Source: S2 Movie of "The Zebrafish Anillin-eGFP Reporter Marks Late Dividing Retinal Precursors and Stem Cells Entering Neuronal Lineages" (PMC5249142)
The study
The authors test whether Anillin-eGFP, a fusion protein made under anillin regulatory sequences, can be used to follow cycling cells in the late embryonic and post-embryonic zebrafish retina, alone or combined with reporters for particular retinal cells.

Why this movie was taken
It follows nuclear movements and divisions in the retina of a living, double transgenic anillin:anillin-eGFP/atoh7:gap-RFP embryo. Left panel, Anillin-eGFP (green): in the nucleus in late G1, S and G2, released into the cytoplasm when the nuclear envelope breaks down, then at the contractile ring and midbody. Middle panel, membrane-bound gap-RFP (magenta), driven by atoh7. Right panel, merge. The labels ONL, INL and GCL mark the outer nuclear, inner nuclear and ganglion cell layers; the apical side is towards the ONL. A white arrowhead marks one dividing cell. Frames are projections of confocal stacks, lateral view. The caption gives 30 to 50 hpf; the printed clock runs from 0 to 16 h 45 min, about 5 min per frame. Scale bar 23 µm.

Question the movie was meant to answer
Where in the retinal epithelium do the nuclei of cycling cells move and where do cells divide, and does this change as the retina matures?

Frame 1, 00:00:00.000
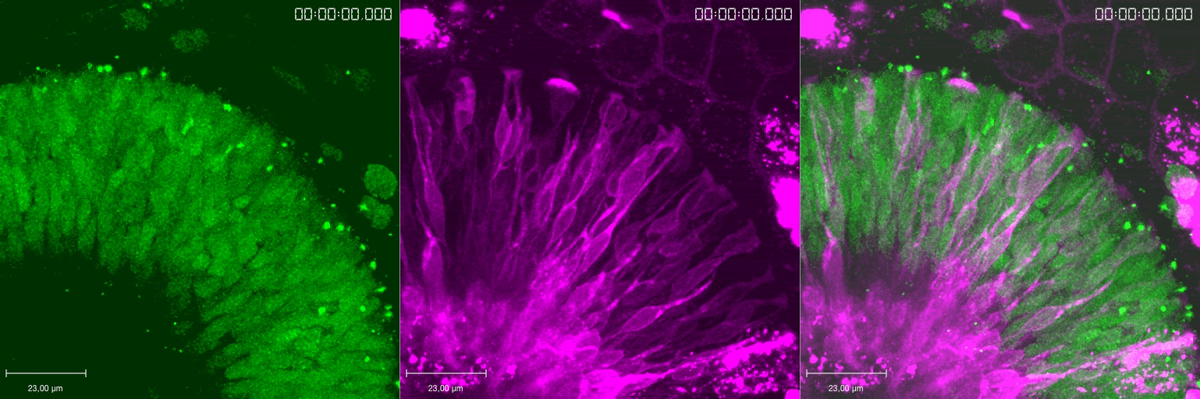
The retina here is still mostly a pseudostratified neuroepithelium: elongated progenitors span from the apical surface, facing the future photoreceptor layer, to the basal side near the lens, with their nuclei stacked at many depths. In such epithelia nuclei shift along this axis with the cell cycle and divide apically, where the centrosomes are anchored. Anillin, a scaffold linking actin, myosin and septins in the cytokinetic ring, is held in the nucleus until the envelope breaks down, so the reporter shows both cycling nuclei and cytokinesis. atoh7 marks progenitors approaching neurogenic divisions and, by RFP persistence, their daughters, including ganglion cells. The experiment asks whether division stays apical as layers form.

At the start, Anillin-eGFP nuclei are packed through most of the epithelium's thickness, so most cells are still cycling. Compact Anillin spots along the apical surface are probably midbodies from recent divisions, though one frame cannot prove it. Slender atoh7 cells run between these nuclei, and some appear to enclose Anillin-positive ones, consistent with progenitors that have yet to divide. Basally, Anillin-eGFP is almost absent while gap-RFP is dense: ganglion cells have probably begun leaving the cycle and settling there, one plump basal soma still trailing an apical process. No inner nuclear layer is distinguishable yet.

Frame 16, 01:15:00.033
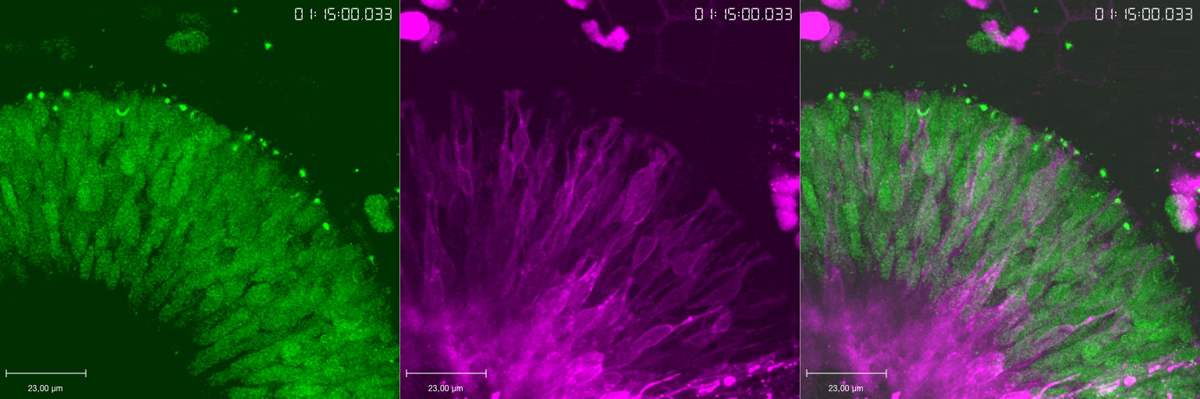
Cycling progenitors are still dividing at the apical surface. There, Anillin forms a small ring about 25 min in, and now a cup whose closed side faces basally. This suggests a contractile ring caught while cutting in from the basal side, as known in other neuroepithelia, which would leave the midbody apically. In a cell outside the retina, an Anillin-labelled, cross-like figure condenses within about 10 min into a dot that persists, supporting the midbody reading of the apical spots.

Some atoh7 cells divide here too, probably: several gap-RFP outlines round up near the apical surface in the first 40 min, then give way to slender profiles. Mitotic rounding fits, though individual daughters cannot be traced.

Deeper, Anillin-filled nuclei remain stacked at many depths, and no rounded mitotic figure stands out among them. Basally, young neurons are settling. The plump atoh7 soma, still Anillin-poor, loses its thin apical process within about 20 min while neighbouring processes stay sharp, so it has probably withdrawn rather than faded. A second atoh7 soma just above moves roughly 10 µm basally during this hour and comes to lie against it, its own processes ending progressively deeper. Zebrafish ganglion cell precursors are known to translocate basally and then retract the apical process (PMC4823885).

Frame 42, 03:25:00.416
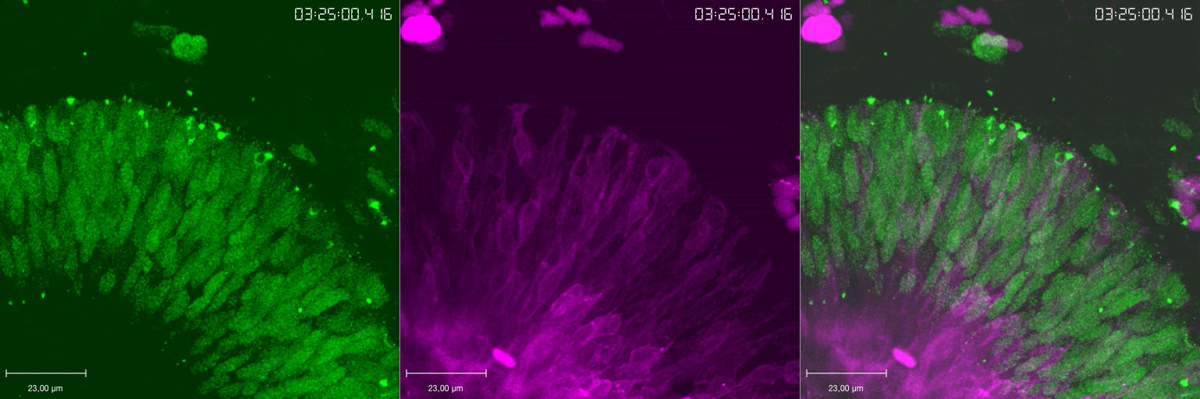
Progenitors keep dividing at the apical surface, and atoh7 cells are probably among them. A gap-RFP cell rounds up there by 1 h 35 min with an Anillin spot over it, and another rounds up at about 2 h 20 min. Anillin rings a few micrometres wide, probably contractile rings seen face-on, appear along the same surface. One at 2 h 20 min is gone 20 min later, and another, smaller ring is there now, so cytokinesis is brief. A rare exception may lie deeper: about 11 µm below the surface, a short Anillin bar at 1 h 40 min condenses within 5 min to a spot that lasts until about 2 h 5 min, as an edge-on ring closing into a midbody would.

Basally, Anillin nuclei become more discrete, separated by dark gaps. Some neighbours may have left the cycle and lost Anillin while settling as neurons, though a shift in imaged depth could also loosen the packing.

One basal atoh7 neuron retracts its apical process. The process is about 17 µm long at 2 h 25 min, about 9 µm at 2 h 55 min and about 5 µm now, with a bright, blunt tip while it shortens. General gap-RFP dimming would not move a bright tip basally, so this is retraction, as expected of a newborn ganglion cell.

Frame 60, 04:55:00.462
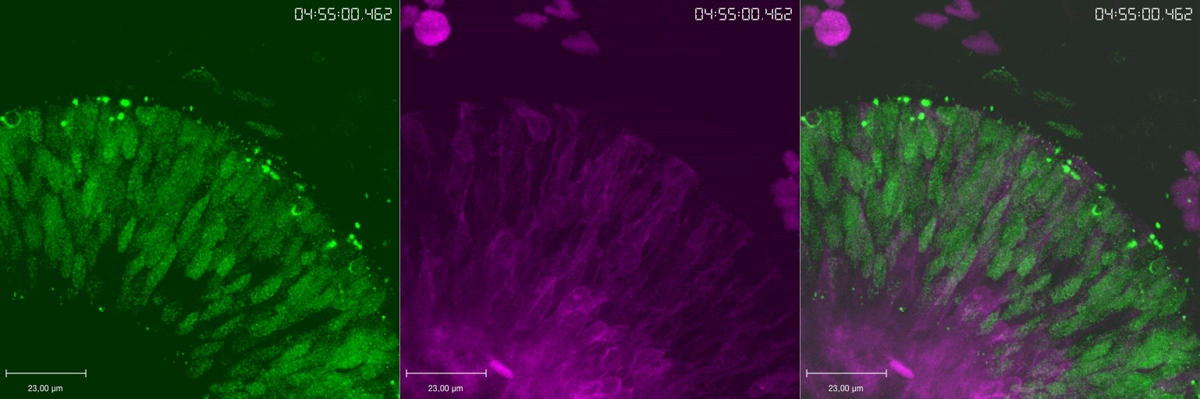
Progenitors keep dividing apically while the basal retina probably continues to shift towards postmitotic neurons. An Anillin cup at the apical surface at 3 h 55 min and another now both open apically, again fitting a ring that closes from the basal side. A wider, nearly complete ring and a fainter arc also lie along this surface now, probably rings at different stages or angles. No clear ring forms among the deeper nuclei.

Outside the retina, one cell runs through the whole reporter cycle. Its nucleus is filled with Anillin at 3 h 30 min; five minutes later the signal is faint and spread over a larger, rounded cell, so the nuclear envelope has probably broken down. A bright Anillin bar crosses it at 3 h 50 min, probably the contractile ring seen edge-on, and by 3 h 55 min only a compact midbody-like dot is left. About 20 min therefore separate Anillin release from ring closure here.

Basally, Anillin nuclei now stand as separate spindles with wider gaps, next to the Anillin-poor, gap-RFP-rich zone. Cell cycle exit now looks more likely, but a changing imaging plane could contribute. A rounded atoh7 cell remains just under the apical surface; whether it divides is unresolved.

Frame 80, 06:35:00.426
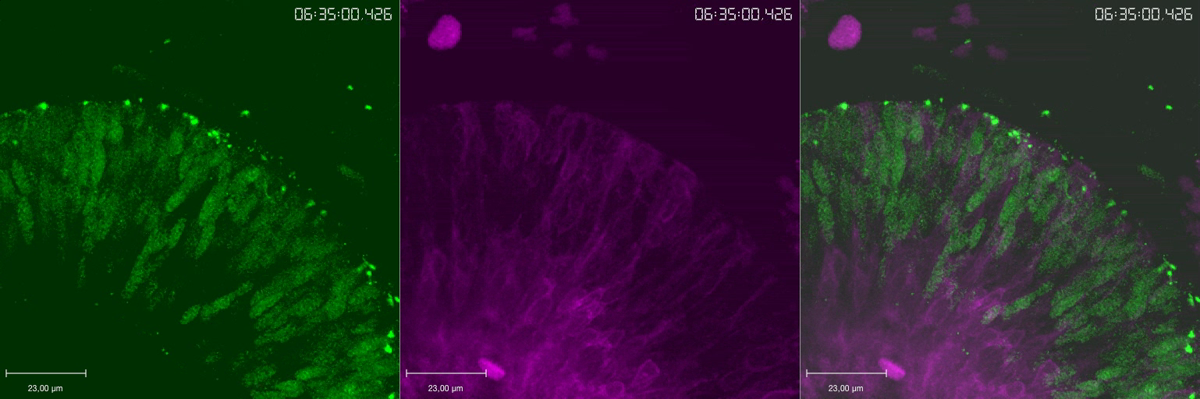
Progenitors keep dividing apically, and atoh7 cells can now be seen among them. One gap-RFP cell is a clean sphere at the surface at 5 h 55 min; five minutes later two smaller outlines lie side by side with an Anillin spot between them, and by 6 h 5 min Anillin sits at the surface above them. This is probably a furrow that closed towards the apex. A brighter atoh7 sphere beside it lasts until 6 h 10 min, encloses an Anillin cup at 6 h 15 min and has compact spots near its apical end at 6 h 20 min, again fitting cytokinesis. The later fates of the daughters cannot be followed.

Other progenitors divide there too. An Anillin cup opening apically at 5 h 10 min is gone 20 min later, a ring at 5 h 45 min gives way to spots by 6 h, and further rings stand at the surface at 6 h 20 min to 6 h 30 min. A short Anillin streak roughly 10 µm deeper at 6 h forms no ring and is soon lost, so it is weak evidence for division away from the surface.

Deeper, wide Anillin-poor gaps now separate elongated nuclei, and the Anillin-rich zone reaches about 35 µm below the surface, down from about 41 µm at the last note. Cells are probably leaving the cycle and losing Anillin. Both reporters have dimmed, however, so bleaching or a depth shift may exaggerate the loss. Distinct layers are still not evident.

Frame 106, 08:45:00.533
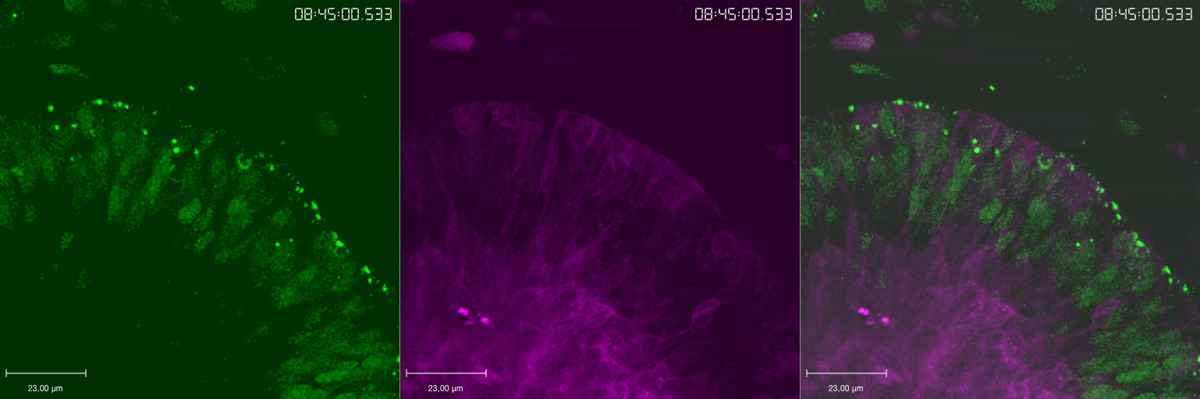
The Anillin-positive cells are withdrawing from the basal retina, so the proliferative zone and the neuron-rich zone are separating. The Anillin-rich zone now reaches about 28 µm below the surface, against 35 µm at the last note, and gap-RFP somata crowd beyond it, probably a ganglion cell layer forming. Exit from the cycle with Anillin loss is the likely main cause. Yet an isolated basal spindle nucleus stays bright until 8 h 20 min while its visible area shrinks, then disappears within 5 min, and its neighbour goes equally abruptly after 8 h 30 min. Such nuclei have more likely left the imaged depth than faded, and extra-retinal nuclei newly visible after 7 h 40 min also suggest a shift.

Progenitors still divide apically: Anillin cups opening apically at 6 h 55 min and 7 h 20 min give way to spots by 7 h 40 min, and others follow at 8 h 25 min and now.

A progenitor also probably divides far from the surface. A small Anillin ring about 21 µm deep at 7 h 50 min becomes a compact spot within 5 min, which stays there until about 8 h 15 min, as a closing ring and midbody would. Paired Anillin spots roughly 8 to 12 µm deep now may have the same origin, although the curved retina is projected and true depths are uncertain.

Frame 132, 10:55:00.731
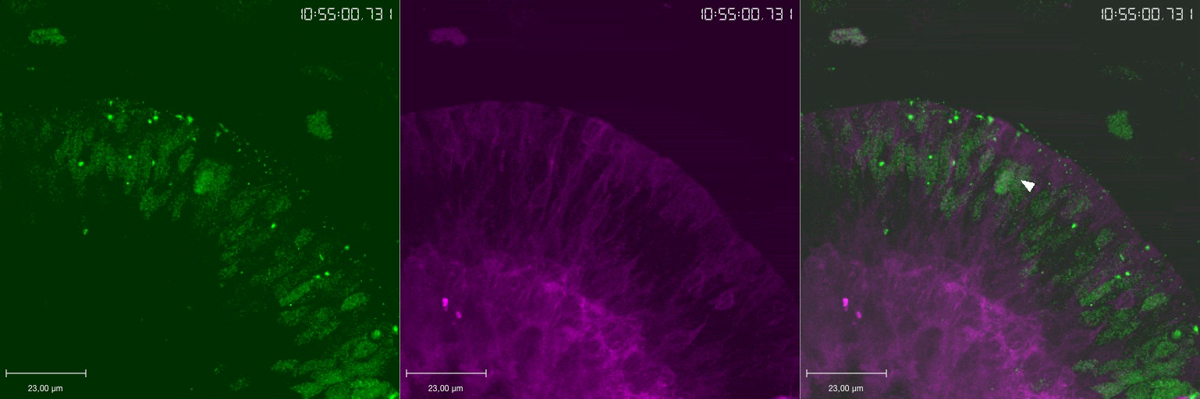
A cycling progenitor is probably entering mitosis away from the apical surface. A spindle-shaped Anillin nucleus sits about 27 µm deep, at the basal edge of the cycling zone, until 10 h 20 min. It then moves about 13 µm apically in 25 min, fastest between 10 h 25 min and 10 h 35 min (about 0.7 µm per min), and shortens from a spindle into an oval. Such a directed run fits G2 migration; in younger zebrafish retinas these runs last 5 to 30 min and end at the apical surface (PMC2791877). This nucleus has instead stopped about 14 µm short of it. Anillin is still mostly nuclear, and no ring has formed yet.

Other cells divide at both sites. Anillin rings stand at or just beneath the surface at 9 h 5 min and 9 h 55 min, and another about 7 µm deep at 9 h 15 min. A short bar about 17 µm deep at 10 h 40 min condenses to a spot 5 min later, probably a subapical ring closing. Surface spots, meanwhile, are sparser and fainter, especially peripherally.

Anillin nuclei now occupy a middle band, roughly 5 to 21 µm deep, between an Anillin-poor, gap-RFP-positive apical strip and another gap above the ganglion cell zone. This is probably early layering, with postmitotic photoreceptor precursors apically and progenitors in the prospective inner nuclear layer, though a depth shift could contribute.

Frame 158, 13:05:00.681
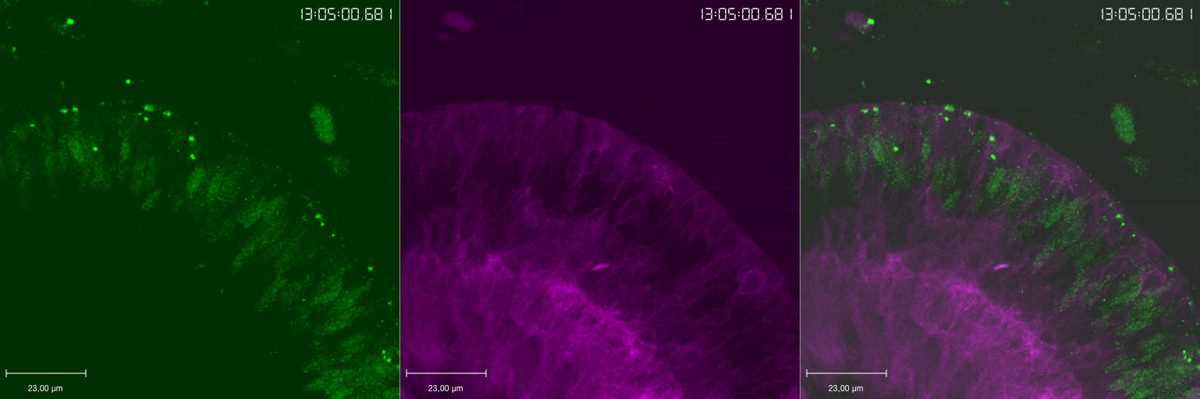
The arrowed progenitor divides without reaching the apical surface. Its nuclear Anillin signal spreads over a rounder area at 11 h, so the nuclear envelope has probably broken down. At 11 h 10 min a small, bright Anillin cup appears in the cell about 12 µm below the surface, and by 11 h 15 min it is a compact spot about 9 µm deep. A spot stays near there past 12 h. Release, ring and midbody thus follow within about 20 min, and the spot's slight apical shift hints that the furrow may still close towards the apex. The daughters are untraced.

Other progenitors still divide apically: Anillin arcs lie at or near the surface at 11 h 40 min and 12 h 20 min, and cups opening apically appear at 12 h 45 min. The sparser surface spots in the last note therefore did not mark an end to apical division; both sites are in use.

Cycling nuclei keep to the same middle band, now dimmer and gappier, between the apical gap-RFP strip and an Anillin-free zone that spans roughly 21 to 45 µm, down to the ganglion cells. The stable borders support a forming inner nuclear layer, while dimming exaggerates the thinning of the band. The outer edge of the ganglion cell zone grows brighter in gap-RFP while the middle of the retina does not, so membrane is probably accumulating there.

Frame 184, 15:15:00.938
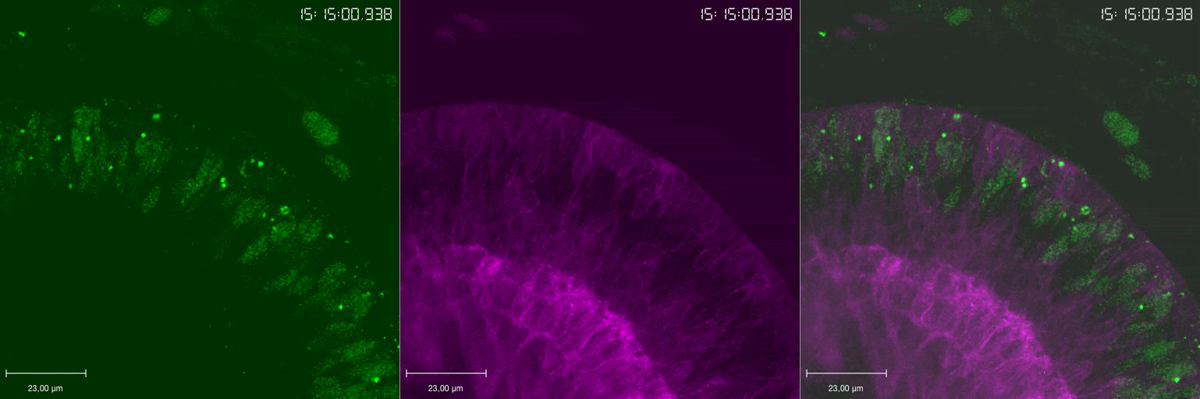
Progenitors divide more and more within the nuclear band, in the outer part of the prospective inner nuclear layer. The clearest case lies about 15 µm deep: a thin Anillin bar about 4 µm long at 13 h 50 min shortens by 13 h 55 min and is a compact spot at 14 h that lasts at least 25 min, as an edge-on ring closing into a midbody would. At 14 h 10 min a short bar about 19 µm deep is replaced by a spot 5 min later. A fainter ring about 8 µm deep at 14 h 30 min and small rings about 4 and 8 µm deep now fit the same process. Anillin spots at 8 to 25 µm outnumber those at the surface in this interval, reversing the early pattern.

Division near the surface has not stopped: a cup opening apically stands there at 13 h 25 min, a bar lies close beneath it at 14 h 10 min, and the brightest ring of the interval appears about 5 µm deep at 14 h 20 min. Crowding by postmitotic photoreceptor precursors may keep some nuclei from reaching the surface, but that is a guess.

Basally, atoh7 somata are outlined more sharply in a compact ganglion cell layer. Its fibrous, gap-RFP-rich outer edge may be the start of inner plexiform neuropil, and Anillin nuclei remain absent there.

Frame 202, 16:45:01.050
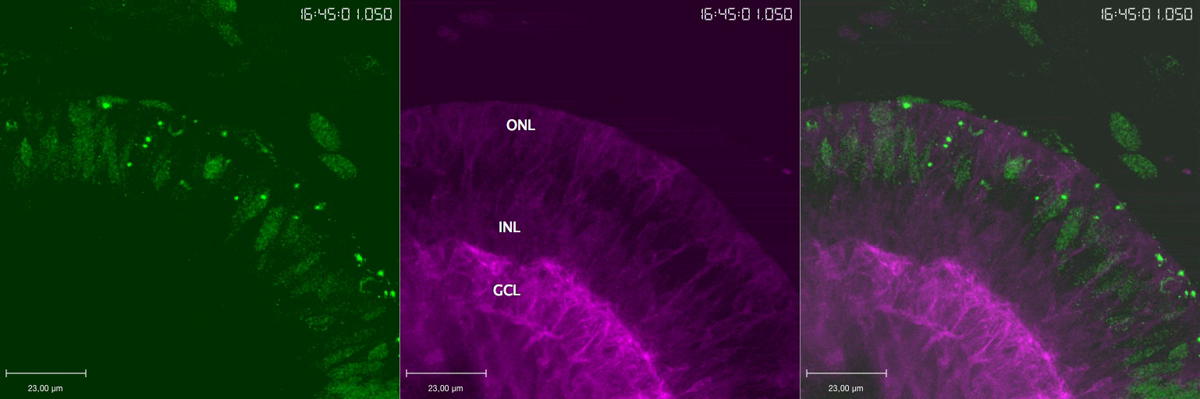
Progenitors continue to divide beneath the apical surface as the layers consolidate. The small rings of the last note give way to compact spots by 15 h 30 min, supporting closure into midbodies. At 15 h 45 min another small ring lies roughly 14 µm deep among cycling nuclei and is replaced within 5 min by a spot that lasts until about 16 h 5 min; a ring about 16 µm deep at 16 h 20 min does the same. Another ring stands about 10 µm deep at 16 h 35 min. Such a repeated order makes subapical cytokinesis the likely reading. A broad, rounded Anillin nucleus about 10 µm deep may now be preparing for mitosis, while an Anillin arc about 5 µm deep suggests that near-apical division persists.

Flattened Anillin nuclei also appear along the apical surface, probably in overlying pigment epithelium or periocular tissue. Some surface spots may therefore belong to non-retinal cells.

The gap-RFP mesh at the ganglion cell layer's outer edge remains dense and is more continuous in places, consistent with growing neurites. The INL label falls in the Anillin-free zone, about 36 µm deep: the inner part of that layer is probably already postmitotic, perhaps amacrine cells, while cycling nuclei lie further out.

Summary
Retinal progenitors cycle in a pseudostratified epithelium. Their nuclei lie at many depths, and division needs an Anillin-rich ring that closes into a midbody. At 0 h, Anillin nuclei fill about 42 µm of depth, while the basal, atoh7-reporter-rich zone is nearly Anillin-free. Neurons are settling there: one atoh7 soma moves basally in the first hour, and another retracts its apical process between 2 h 25 min and 3 h 25 min. Through about 6 h 35 min, nearly all recognisable rings and cups form at the apical surface, and two atoh7 cells probably divide there at about 6 h and 6 h 15 min.

The Anillin-rich zone then contracts to about 35 µm by 6 h 35 min, 28 µm by 8 h 45 min and a band 5 to 21 µm deep by 10 h 55 min, where it stays. Cell cycle exit is the likely cause, although dimming and depth shifts exaggerate the loss. The arrowed progenitor divides below the surface at about 11 h 10 min, and more subapical rings or bars close into spots between 13 h 50 min and 16 h 25 min. By 16 h 45 min a compact ganglion cell layer lies beneath a probably postmitotic inner zone.

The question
The movie largely answers this. Early divisions are overwhelmingly apical: between 1 h 20 min and 3 h 25 min about 25 Anillin spots per frame lie at the surface and about 1 lies 8 to 25 µm deep. In the last 1.5 h the numbers are about 4 and 6, so the balance shifts inwards. Uniform dimming cannot explain a rise in deep spots, but spots persist, some surface spots are not retinal, and neither count is a division rate. Subapical cytokinesis is not wholly new, since isolated cases probably occur at 1 h 40 min (11 µm deep) and 7 h 50 min (21 µm). Apical or near-apical division continues late (12 h 45 min, 14 h 20 min), so both sites are used.

Nuclear movement is clearest for the arrowed nucleus, which moved about 13 µm apically between 10 h 20 min and 10 h 45 min, stopped about 14 µm short of the surface, then divided. Projection of a curved retina, five-minute sampling and untraced daughters leave exact depths and fates unresolved.

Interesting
1. Apical Anillin cups repeatedly open apically, and in one atoh7 cell Anillin passes within 5 min from between the daughters to the surface, suggesting that furrows close towards the apex. I am fairly confident for surface divisions. The arrowed cell's ring, about 12 µm deep, leaves a spot about 9 µm deep, a weak hint of the same polarity there. Faster three-dimensional imaging with a junction marker would test it.

2. The arrowed progenitor makes a directed apical run but rounds up short of the surface, whereas such runs end apically in younger retinas (PMC2791877). Photoreceptor precursors might block it, or it might be a committed precursor; non-apical mitoses in the bird retina are linked to horizontal cell precursors (PMC9125163). Confidence in either cause is low. Lineage tracing with vsx1 or ptf1a reporters, a centrosome marker and photoreceptor ablation could separate them.

3. The atoh7 reporter brightens at the outer edge of the ganglion cell layer from about 9 to 10 h, nearly doubling by the end, while the cycling band does not. A general change in exposure is therefore unlikely. Growing dendrites could concentrate membrane there, moderately likely, but imaging depth may contribute. Sparse membrane labelling of ganglion and amacrine cells, with a synaptic marker, would test this.

